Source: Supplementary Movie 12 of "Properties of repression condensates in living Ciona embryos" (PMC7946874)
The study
The authors examine how Hes transcriptional repressors and their corepressor Groucho/TLE are distributed and behave in nuclei, mainly in live Ciona embryos, with added experiments on the human proteins HES1 and TLE1 in cultured HEK293 cells.

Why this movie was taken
It is one of the human-cell experiments using the optogenetic "corelet" system, in which light makes sspB-tagged proteins bind nuclear iLID and so brings them together. A single human cell nucleus expresses HES1 E43V,R49C fused to mCherry and sspB; the two substitutions are designed to stop HES1 binding DNA. A companion movie shows wild-type HES1. The view is one greyscale panel, presumably the mCherry signal, so brighter means more of the HES1 fusion. Human cells were imaged on a laser scanning confocal microscope at 37 °C. The printed clock gives seconds after light activation, from 0 to 176 s over 73 frames (about 2.4 s apart if evenly spaced). Scale bar 5 µm.

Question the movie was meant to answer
How does the distribution of this HES1 mutant in the nucleus behave over time after light activation?

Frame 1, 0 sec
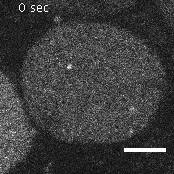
This HEK293 nucleus holds a HES1 fusion that has not yet been visibly gathered by light: the mCherry signal is spread finely through the nucleoplasm and drops sharply at the nuclear edge, so the mutant still enters and stays in the nucleus.

HES1 is a bHLH repressor. It normally dimerises, grips target DNA through its basic region and uses its C-terminal WRPW motif to recruit Groucho/TLE, which helps silence the gene. E43V and R49C are meant to disable DNA binding while probably leaving the rest of the protein able to interact. In standard corelets, iLID sits on multivalent ferritin cores. Blue light opens iLID to sspB, so each core collects many HES1 copies and raises their local valence. The experiment asks whether HES1 crowded this way can condense without holding onto DNA.

At time zero one compact spot stands out, with a few fainter ones near the nuclear margin. These could be pre-existing assemblies or aggregates, or the first effect of activation; one frame cannot tell. Most of the protein is dispersed, with no obvious nucleolar exclusion above the noise. A neighbouring cell is brighter, probably because it expresses more fusion, and corelet condensation generally depends on concentration as well as on the core-to-protein ratio.

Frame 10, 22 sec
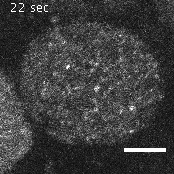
Light-driven crosslinking is now gathering the HES1 mutant into many small clusters, so a protein designed not to bind DNA can still assemble once its valence is raised. Within about 10 s the even nucleoplasm turns grainy. A focus near the nuclear centre is visible by 9 s and persists to 22 s, while fainter ones appear across the nucleus and the space between them looks somewhat darker, as expected if clusters draw on the dispersed pool.

iLID captures sspB within seconds in other work, so the slower coarsening probably reflects loaded cores meeting and sticking through HES1 contacts, perhaps bridged by endogenous Groucho/TLE. Residual DNA contact, or pairing with native HES1, is not excluded.

The spot bright at time zero hardly moves and the one near the margin brightens, so these may be older assemblies that recruit more fusion. The central focus also stays nearly put, perhaps confined by surrounding chromatin. The foci are too small to show whether they are liquid.

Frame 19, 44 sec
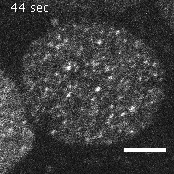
The HES1 mutant is now condensing at many sites at once: distinct foci have multiplied through the nuclear interior and near its edge, most clearly from about 34 s. At 22 s only a few stood clear of the noise, so "many small clusters" fits this interval better. Foci that appear in the upper nucleus and beside the older lower-right spot by 34 to 36 s are still there at 44 s, so at least some are lasting assemblies.

The central focus barely moves, and the spot present from time zero gains close companions by 34 s without clearly fusing with them. Loaded cores are probably joining locally while chromatin limits their travel, which would favour many small foci over a few large ones. Strong DNA binding therefore seems unnecessary for assembly, though this nucleus alone cannot show whether it alters the rate or size.

The brighter neighbour is also turning clumpy but keeps a high dispersed signal, perhaps because its fusion outnumbers the available core sites.

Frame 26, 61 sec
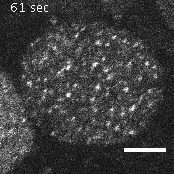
The HES1 mutant is now consolidating: condensates that were diffuse patches become compact, and the dispersed signal between them looks slightly lower. Just above the nuclear centre, a loose patch at 44 s tightens by 53 s into a bright focus that is still there at 61 s. Others stand out by 58 s near the left margin and to the right of the central focus. Loaded cores are probably packing together locally while dispersed protein keeps joining, although foci drifting into the thin optical section could add to the count.

Fusion still looks limited. The spot present since time zero, left of centre, gains a streak from 48 s that is clearest at 56 s and at 61 s is a short chain of touching spots rather than one rounded body. That could reflect slow coalescence, confinement by chromatin, or small assemblies crossing during the scan. The central focus hardly moves and is no brighter than before, so growth is not concentrating in one dominant condensate.

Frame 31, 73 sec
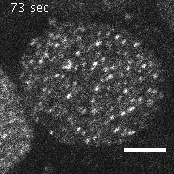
The HES1 mutant now seems to be holding an array of many small, slow-moving condensates while a few more join it. The central focus and the one to its lower left shift only slightly over 12 s. A new focus between the left cluster and the upper margin stands out at 66 s and lasts to 73 s, so the protein is either still assembling locally or a condensate has drifted into the section.

The chain left of centre argues against simple liquid coalescence: its tail thins from 66 s and by 70 s leaves separate spots below the main focus, which does not become rounder and is a broad, irregular clump at 73 s. The tail probably separated, although movement out of the focal plane could contribute. In the lower right, two condensates about 1 µm apart remain separate throughout. Surrounding chromatin could be holding them apart, although stiff, heavily crosslinked condensates would also merge slowly. Without DNA binding by the mutant itself, confinement would have to come from obstruction or from partners.

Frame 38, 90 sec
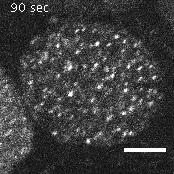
The HES1 mutant is still loading its condensates over these 17 s, although their layout changes little. Foci stand out further from a slightly lower dispersed signal while the mean nuclear signal stays level, so existing protein is being gathered rather than lost to bleaching. Most bright foci can be matched from start to end, including those near the upper margin, which barely move. The central focus and the one to its lower left each shift by about 0.3 µm, so this is local jostling rather than drift of the whole nucleus, probably caused by chromatin motion and constrained diffusion.

A focus at the lower edge becomes brighter and more compact by 88 to 90 s, consistent with continued recruitment or movement into focus. Another near the lower margin fades, so the apparent count partly reflects exchange with other focal planes.

No coalescence is convincing. The clump left of centre stays irregular, the elongated cluster right of centre does not round up, and the lower-right pair stays separate. Contact alone therefore does not guarantee rapid fusion, favouring obstruction or slow internal rearrangement, though these foci are near the resolution limit.

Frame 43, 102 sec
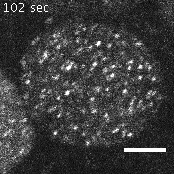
The HES1 mutant keeps a population of small condensates whose individual members are still changing. The central focus, compact at 90 to 93 s, becomes dim and diffuse from 95 s, while a small focus about 1 µm to its right appears by 95 s and is compact at 102 s. The central condensate may be shedding material or loosening, but slight movement out of the section while another assembly enters explains this equally well.

The lower-edge focus that had brightened by 90 s is weaker by 100 to 102 s, so movement into focus now explains that brightening better than continued recruitment. Many other foci remain traceable, and the lower-right pair is still separate.

Right of centre, the elongated cluster appears as a compact focus beside a fainter patch at 102 s; one frame cannot establish rounding. Overall, the protein probably alternates between local clustering and limited motion within chromatin, without coarsening into a few large bodies.

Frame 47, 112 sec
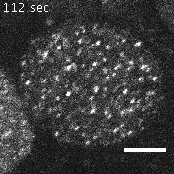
The HES1 mutant keeps much the same population of small condensates, and one apparent loss reverses. The central focus, dim and diffuse since 95 s, brightens from 107 s and is compact again at 110 to 112 s in nearly the same place, while the small focus to its right fades. Movement through the thin optical section now explains the earlier dimming better than dissolution, although loosening and renewed recruitment of fusion remain possible.

Right of centre, the elongated cluster did not round up: it is stretched at 105 to 107 s, then appears as two small spots nearly 1 µm apart at 110 to 112 s. These were probably neighbouring assemblies in loose contact, held by surrounding chromatin or too internally stiff to fuse.

In the right-lower interior, a streak seen at 102 s gives way to a compact focus by 110 s, with separate patches below. Local packing or a change in focal plane could produce this, so remodelling continues without clear net coarsening.

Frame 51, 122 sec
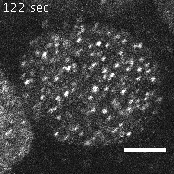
The HES1 mutant's net gathering has slowed: foci stand out only slightly more than 10 s earlier, while a lasting set of small condensates keeps rearranging locally. Near the upper-right margin, a single elongated focus at 112 s resolves by 115 s into two touching spots about 0.6 µm apart, which are still a doublet at 122 s. This could be partial separation of two weakly joined assemblies, or rotation of a pair into view.

Right of centre, the two spots nearly 1 µm apart remain distinct at 122 s, though they and the focus above them are now brighter and form a loose group. In the lower interior, a streak gives way by 120 s to a bright focus and a neighbour, which then dims. A patch in the right-lower interior brightens by 120 s but is diffuse again at 122 s, so it is not yet a stable condensate.

The central focus stays compact and nearly in place, so its recovery has lasted. The small focus to its right, faint at 117 to 120 s, is bright again by 122 s, so these are two separate bodies rather than one that moved. Chromatin probably confines these assemblies, but stiff interiors could also prevent merging.

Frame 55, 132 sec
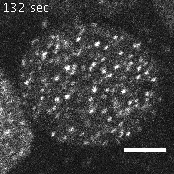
The HES1 mutant keeps its array of small condensates while close neighbours flicker between touching and resolved, without lasting fusion. The upper-right doublet looks like one elongated focus from 124 to 129 s and is two touching spots again at 132 s. That weakens my earlier suggestion of partial separation: a lasting pair that tilts or shifts within the section fits better. Left of centre, the clump contracts to a compact focus by 127 s, and the looser patch beside it sharpens into a separate cluster by 132 s rather than being absorbed.

Right of centre, the loose group loses its lower-left spot by 124 s and the remaining lower focus dims, so its earlier brightening was not sustained growth. The right-lower patch tightens at 127 s but is diffuse again by 129 s.

The central focus and its lower-left neighbours move no more than about 0.4 µm. Corralling by chromatin probably permits this jostling, though slow internal rearrangement could equally block merging.

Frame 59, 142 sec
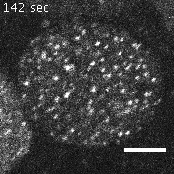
The HES1 mutant keeps its population of small condensates, with neighbours making and loosening contact but no net coarsening. Left of centre, the cluster that had separated by 132 s meets the main focus again by 137 s. They form an elongated body just over 1 µm long at 139 s, but at 142 s a bright focus and a looser patch can still be told apart. This looks like docking without full mixing, perhaps because crosslinked cores rearrange slowly inside, though overlap in depth could mimic contact.

The central focus stays within about 0.2 µm of its position. A pair at the lower-right margin is separate, with its inner member recovering at 142 s after being dim at 139 s. Farther in, the pair followed since 73 s is less clear: its outer member persists while its inner one weakens at 134 s and again at 142 s. Near the upper-left margin, one focus loosens from 137 s while another just above it becomes compact by 142 s, so gains and losses roughly balance. Limited chromatin motion and exchange with other focal planes probably explain most of this, although protein exchange between condensates cannot be excluded.

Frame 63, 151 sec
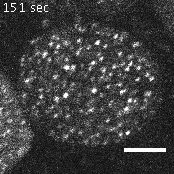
The HES1 mutant's condensates are still touching and parting without merging. Left of centre, the bright focus and its looser patch stay in contact until 149 s, then resolve by 151 s into two spots about 0.7 µm apart, supporting docking without mixing. In the upper-right interior, a single rod at 147 to 149 s gives way to two spots about 0.8 µm apart. Either crosslinked interiors too stiff to flow together or a chromatin barrier could keep such neighbours distinct, although tilting of a pair could also resolve it.

Local packing and loosening still roughly balance. Above centre, a diffuse patch becomes a compact focus by 147 s and persists, slightly stretched. The lower-right focus visible since the first frames brightens and is compact from 147 to 151 s, while the right-lower patch that tightened at 127 s stays faint; that tightening left no lasting condensate. Focal shifts may contribute, but the central focus remains compact and in place, so whole-nucleus defocus is unlikely.

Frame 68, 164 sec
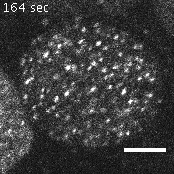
The HES1 mutant's condensates keep rearranging locally, and one close pair now looks like a possible merger. In the right-central nucleus, a two-lobed focus at 151 s becomes a single bright focus by 154 s and stays so through 164 s. It is slightly elongated from about 158 s rather than round, so crosslinked cores may be packing together without relaxing like a fluid droplet, although a pair tilting in depth would look similar.

Elsewhere contact still does not bring mixing. The left-of-centre focus and its looser patch repeatedly touch and resolve, and both can still be told apart at 164 s. The pair at the lower-right margin also stays separate. Farther in, the long-lived lower-right focus loosens from 156 s and its inner partner is often lost in a diffuse band, either because both spread or because they leave the section. The central focus stays in place but looks stretched at 164 s, too briefly to interpret. Overall, the array persists without clear net coarsening, consistent with confinement by chromatin or slow internal rearrangement.

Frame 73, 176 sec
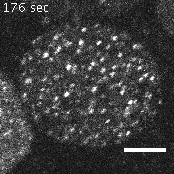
The HES1 mutant ends the movie as many small, separate condensates, and the possible right-central merger now looks doubtful. That focus shows two lobes again at 166 s, is compact at 173 s, then is dimmer and stretched at 176 s, so an unfused pair tilting in depth fits better than stable packing. The central focus is compact again by 173 s, so its stretch at 164 s was transient. The left-of-centre focus and its looser patch are still distinct, as is the pair at the lower-right margin. The inner lower-right pair is no longer clearly two condensates and ends as a stretched patch, which does not show fusion because neither rounding nor a brighter product is seen.

Local packing continues: near the top, a streak becomes a brighter, compact focus by 173 s with a smaller one below it, while a focus right of centre fades into a diffuse patch. Focal shifts could contribute to both.

Overall, light gathers this mutant mostly within two minutes: foci stand out about half as much as they finally will by 50 s, and gain little after about 120 s. Direct DNA binding by the mutant therefore seems unnecessary for assembly, but comparison with wild type is needed to tell whether it affects condensate size or mobility.

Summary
HES1 normally dimerises, binds DNA and recruits Groucho/TLE. Here the mutant is designed not to bind DNA, and light links its sspB tag to iLID, which in standard corelets sits on 24-subunit ferritin cores (PMC12254321). At 0 s the fusion is mostly dispersed through the nucleus, with one compact spot already present. The nucleoplasm turns grainy by about 10 s and foci multiply from about 34 s. Foci stand out about half as much as they finally will by 50 s and nearly fully by 120 s, from a falling dispersed pool at constant mean nuclear signal, so protein is redistributed. Thereafter the array persists to 176 s with little net coarsening. Condensates jostle, brighten and fade, partly through focal shifts: the central focus dimmed from 95 s and returned by 110 s. Neighbours touch and part, but no fusion is convincing. Loaded cores probably stick through HES1 contacts, perhaps with endogenous Groucho/TLE, while nuclear obstruction, stiff interiors or both limit merging. Native HES1 partners or residual DNA contact could also contribute.

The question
After light activation, this HES1 mutant goes from nearly even to punctate over about two minutes, then remains as many small, slow-moving foci. Comparing 0, 61 and 122 s shows assembly; 122, 142 and 176 s show persistence. The central focus moves about 0.6 µm between 61 and 176 s, over half of it shared with surrounding foci as the nuclear interior shifts. The movie answers the distribution question clearly for this nucleus and optical section. In the wild-type companion movie the protein is already patchy at 0 s, leaves dark, nucleolus-like areas and keeps much the same map of patches; its contrast rises by less than half, against several-fold here. DNA binding could explain that fixed pattern, but the two nuclei may also differ in expression, core ratio or earlier light exposure. Direct binding appears unnecessary for clustering. One nucleus of each, without an sspB-only control, cannot separate HES1-driven assembly from the corelet's own contribution.

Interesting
1. The spot present at 0 s stays within about 0.3 µm to 176 s, brightens, and is the same body as the left-of-centre focus that acquires a looser neighbour. It could be a fixed seed or an old aggregate that recruits fusion. Persistence is fairly certain, seeding is not. Pre-activation imaging, photobleaching recovery and switching the light off would test this.

2. The brighter neighbouring cell forms clumps yet keeps a high dispersed signal. Excess fusion may saturate the cores and lower effective valence. Confidence is moderate for the pattern, low for the cause, since illumination or depth may differ. Measuring cores and fusion together across many cells would test it.

3. That time-zero spot and its neighbour dock by 139 s and resolve by 151 s, remaining distinct at 176 s, while a faint body outside the nucleus, probably cytoplasmic, drifts about 1.4 µm. In human U2OS nuclei FUS-based corelets often coalesce (PMC12254321), and in a companion Ciona movie two Hes.a DNA-binding-mutant droplets merge and round up. Nuclear obstruction therefore need not block fusion, and slow exchange within these HES1 assemblies becomes a stronger candidate; in simulations, long-lived sticker bonds arrest merging (PMC11788481). Confidence is moderate for non-fusion, low for the cause, because proteins and droplet sizes differ. Bleaching half a focus, plus three-dimensional tracking before and after loosening chromatin or nuclear actin, could separate stiffness from confinement.

